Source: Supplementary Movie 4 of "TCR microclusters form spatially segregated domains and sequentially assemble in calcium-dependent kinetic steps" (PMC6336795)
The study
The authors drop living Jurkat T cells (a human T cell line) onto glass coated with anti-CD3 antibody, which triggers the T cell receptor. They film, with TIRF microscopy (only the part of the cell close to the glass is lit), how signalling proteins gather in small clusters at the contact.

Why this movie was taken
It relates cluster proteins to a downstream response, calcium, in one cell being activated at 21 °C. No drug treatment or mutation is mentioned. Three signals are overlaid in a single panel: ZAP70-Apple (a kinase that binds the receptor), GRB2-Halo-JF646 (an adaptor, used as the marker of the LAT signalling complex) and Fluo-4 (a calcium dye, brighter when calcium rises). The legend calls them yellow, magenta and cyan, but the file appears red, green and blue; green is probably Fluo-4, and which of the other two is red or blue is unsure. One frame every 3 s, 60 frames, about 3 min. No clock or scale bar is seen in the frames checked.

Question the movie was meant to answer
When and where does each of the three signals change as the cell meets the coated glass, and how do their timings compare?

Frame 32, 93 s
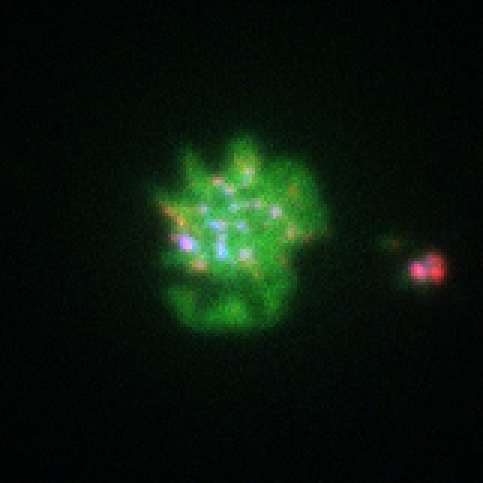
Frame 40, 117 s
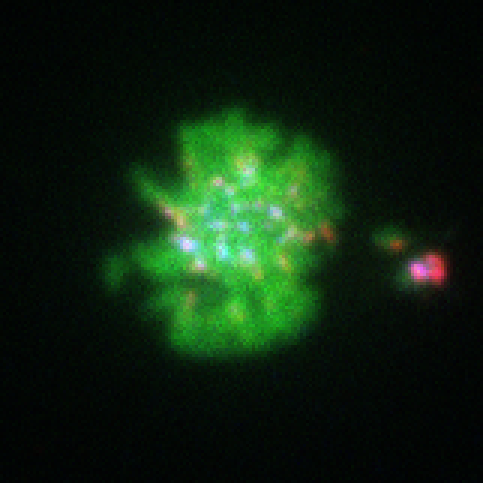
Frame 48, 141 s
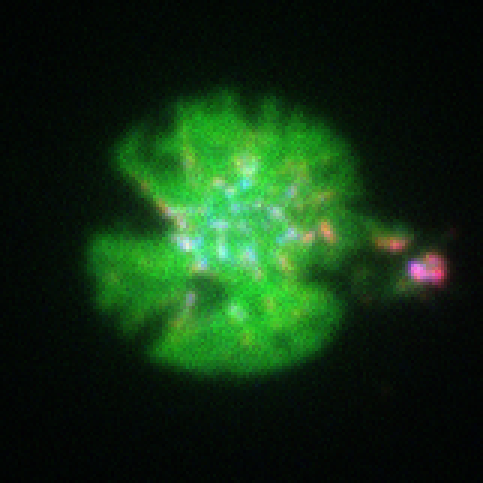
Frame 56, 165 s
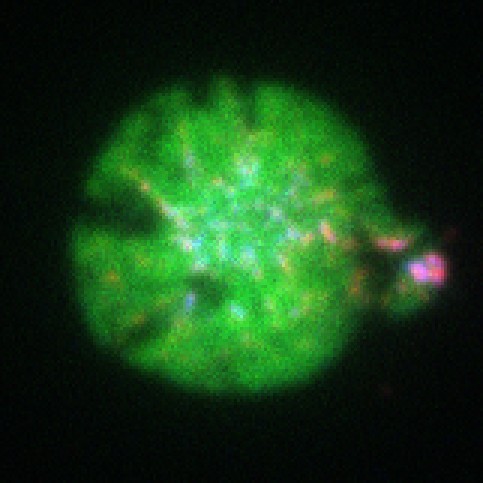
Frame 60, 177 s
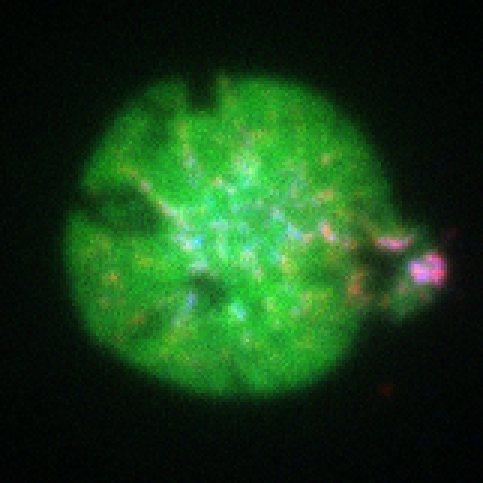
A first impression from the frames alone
GRB2 may sit on the centre-facing side of ZAP70 at sites on opposite sides of the cell. Seen: in later frames the presumed GRB2 signal is offset from the presumed ZAP70 signal at several sites. It lies to the right of the large left cluster, on the inner side of the right-hand row, below the upper lobe cluster and on the main-contact side of the distant contact (about 150-160 s). These offsets point in different directions, mostly toward the cell centre, so one channel shift would not explain them. Known: super-resolution work places LAT and its adaptors beside the ZAP70-containing receptor domain, and adaptor clusters can move inward with actin flow. Inference: receptors and ZAP70 stay on immobile antibody while LAT complexes are pulled or assembled inward, so the segregation would be radially polarised. The lower-lobe punctum does not clearly fit, and the offsets are only one or two pixels.

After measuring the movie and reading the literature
Adaptor GRB2 leans inward from ZAP70
In one filmed T cell, the adaptor GRB2 came to sit slightly closer to the cell centre than the kinase ZAP70 at 26 of 29 established signalling clusters, but two sharper movies of GRB2's partner proteins show no such lean, so it may not be general.

A T cell landing on activating glass builds patches of ZAP70 at its receptors and then adds the adaptor GRB2. The first reader saw GRB2 on the centre-facing side of ZAP70 and proposed inward pull or assembly.

What speaks against a general rule comes first. This is one cell. LAT and SLP76, which join the same complex as GRB2, show no inward preference around ZAP70 in the two TIRF-SIM movies that allow the test (0 of 2). Movie 5, GRB2 against the receptor chain, is ambiguous because the receptor leans as well. Channel registration by beads and blocking actin cannot be run here.

In this cell the lean is real in the pixels. Of 29 clusters present at frame 39, 26 have GRB2 toward the cell centre over frames 49-59, by 0.43 px [0.29,0.57]; the sideways component is zero, 13 of 29. Other choices of centre give 0.28-0.43 px. Injected shifts are recovered. It is absent or slightly reversed at frames 15-20 and weaker when young clusters are included, 0.20 px and 63% inward. Among the reader's sites, the right row and distant contact agree, the large left cluster is small at 0.22 px, and the upper lobe is inward by centroid but not by late cross-correlation; the bar near the distant contact leans the opposite way.

A fixed colour error does not fit, since the shift is at most 0.25 px and the radial term changes sign with time; a focus-dependent error remains possible. Diffuse GRB2 under the cell centre yields only 0.00-0.05 px when simulated.

I first blamed the paper's 27 s delay between ZAP70 and GRB2. It does account for the outer ring, where GRB2 resembles earlier ZAP70. But at the same established clusters the offset is 0.46 px against current ZAP70 and 0.42 against ZAP70 30 s earlier (frame 55, 44 clusters), and ZAP70 itself hardly moves. That explanation is withdrawn for mature clusters. The centroid test that favoured it lost sites and jumped to neighbours.

The cause is untested. Inward actin flow pulling the GRB2 domain is plausible: the paper describes such pull, with some domains detaching and most staying adjacent, and LAT condensates move inward with actin elsewhere (PMC6624021). At the distant contact GRB2 briefly bulges toward the main contact beside fixed ZAP70. The source shows adjacency and delay but, in what I opened, never direction. What is left as new is a small inward polarity of attached clusters, in one cell.

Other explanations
1. Delay plus outward growth. For: outer-ring lag match; centroids at nine sites fall from 0.84 to 0.27 to 0.01 px against ZAP70 0, 30, 42 s earlier, but different sites drop out and windows jump to neighbours (values to -4 px), and at the last two frames the 30 s lag removes little at the large left cluster and the upper lobe. Against: matched sites keep the offset. About 15% for mature clusters; likely for the edge gradient.
2. Colour shift or magnification. For: no beads. Against: global shift at most 0.25 px; fitted radial gain changes sign with time (+0.003/+0.014 to -0.004/-0.008). A focus-dependent change is not excluded. About 10%.
3. Diffuse GRB2 brighter in the centre. Against: simulated GRB2 = ZAP70 puncta plus the measured diffuse signal gives -0.02 to 0.00 px; with a radial GRB2/ZAP70 ratio -0.00 to 0.05. About 5-10%. It and neighbours do inflate raw centroids.
4. Random adjacency of two segregated domains. For: Movies 2 and 3 show no direction. Against in this cell: 26 of 29, tangential 13 of 29. About 5% here.

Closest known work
PMC6336795 (source, opened): adjacent domains, 27 s lag, some signalling clusters detaching under inward actin flow; what is left as new is the direction of the small offset at clusters that stay attached, in one cell. PMC6624021 (opened, passages): LAT condensates move radially inward with actin in Jurkat cells on mobile bilayers; no offset from immobile ZAP70 in the passages read. PMC5964120 and PMC12936205 (abstract openings only): LAT microcluster versus vesicle timing; inward and outward receptor movement. Yokosuka 2005 (Zap70 and SLP-76 microclusters) seen only as a reference, not read; older reports that adaptors move inward from ZAP70 were a lead from memory, not checked.

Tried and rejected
Wrong centre gave NaN, replaced (22). Raw centroids (30) inflated by neighbours. Age-versus-radius regression cannot separate the two (correlation to -0.92); radius predicted the GRB2/ZAP70 ratio better than age (R2 0.61-0.66 vs 0.38-0.50). The first report's claim that the recruitment delay is the main cause failed the matched-site test (41) and is withdrawn for mature clusters.

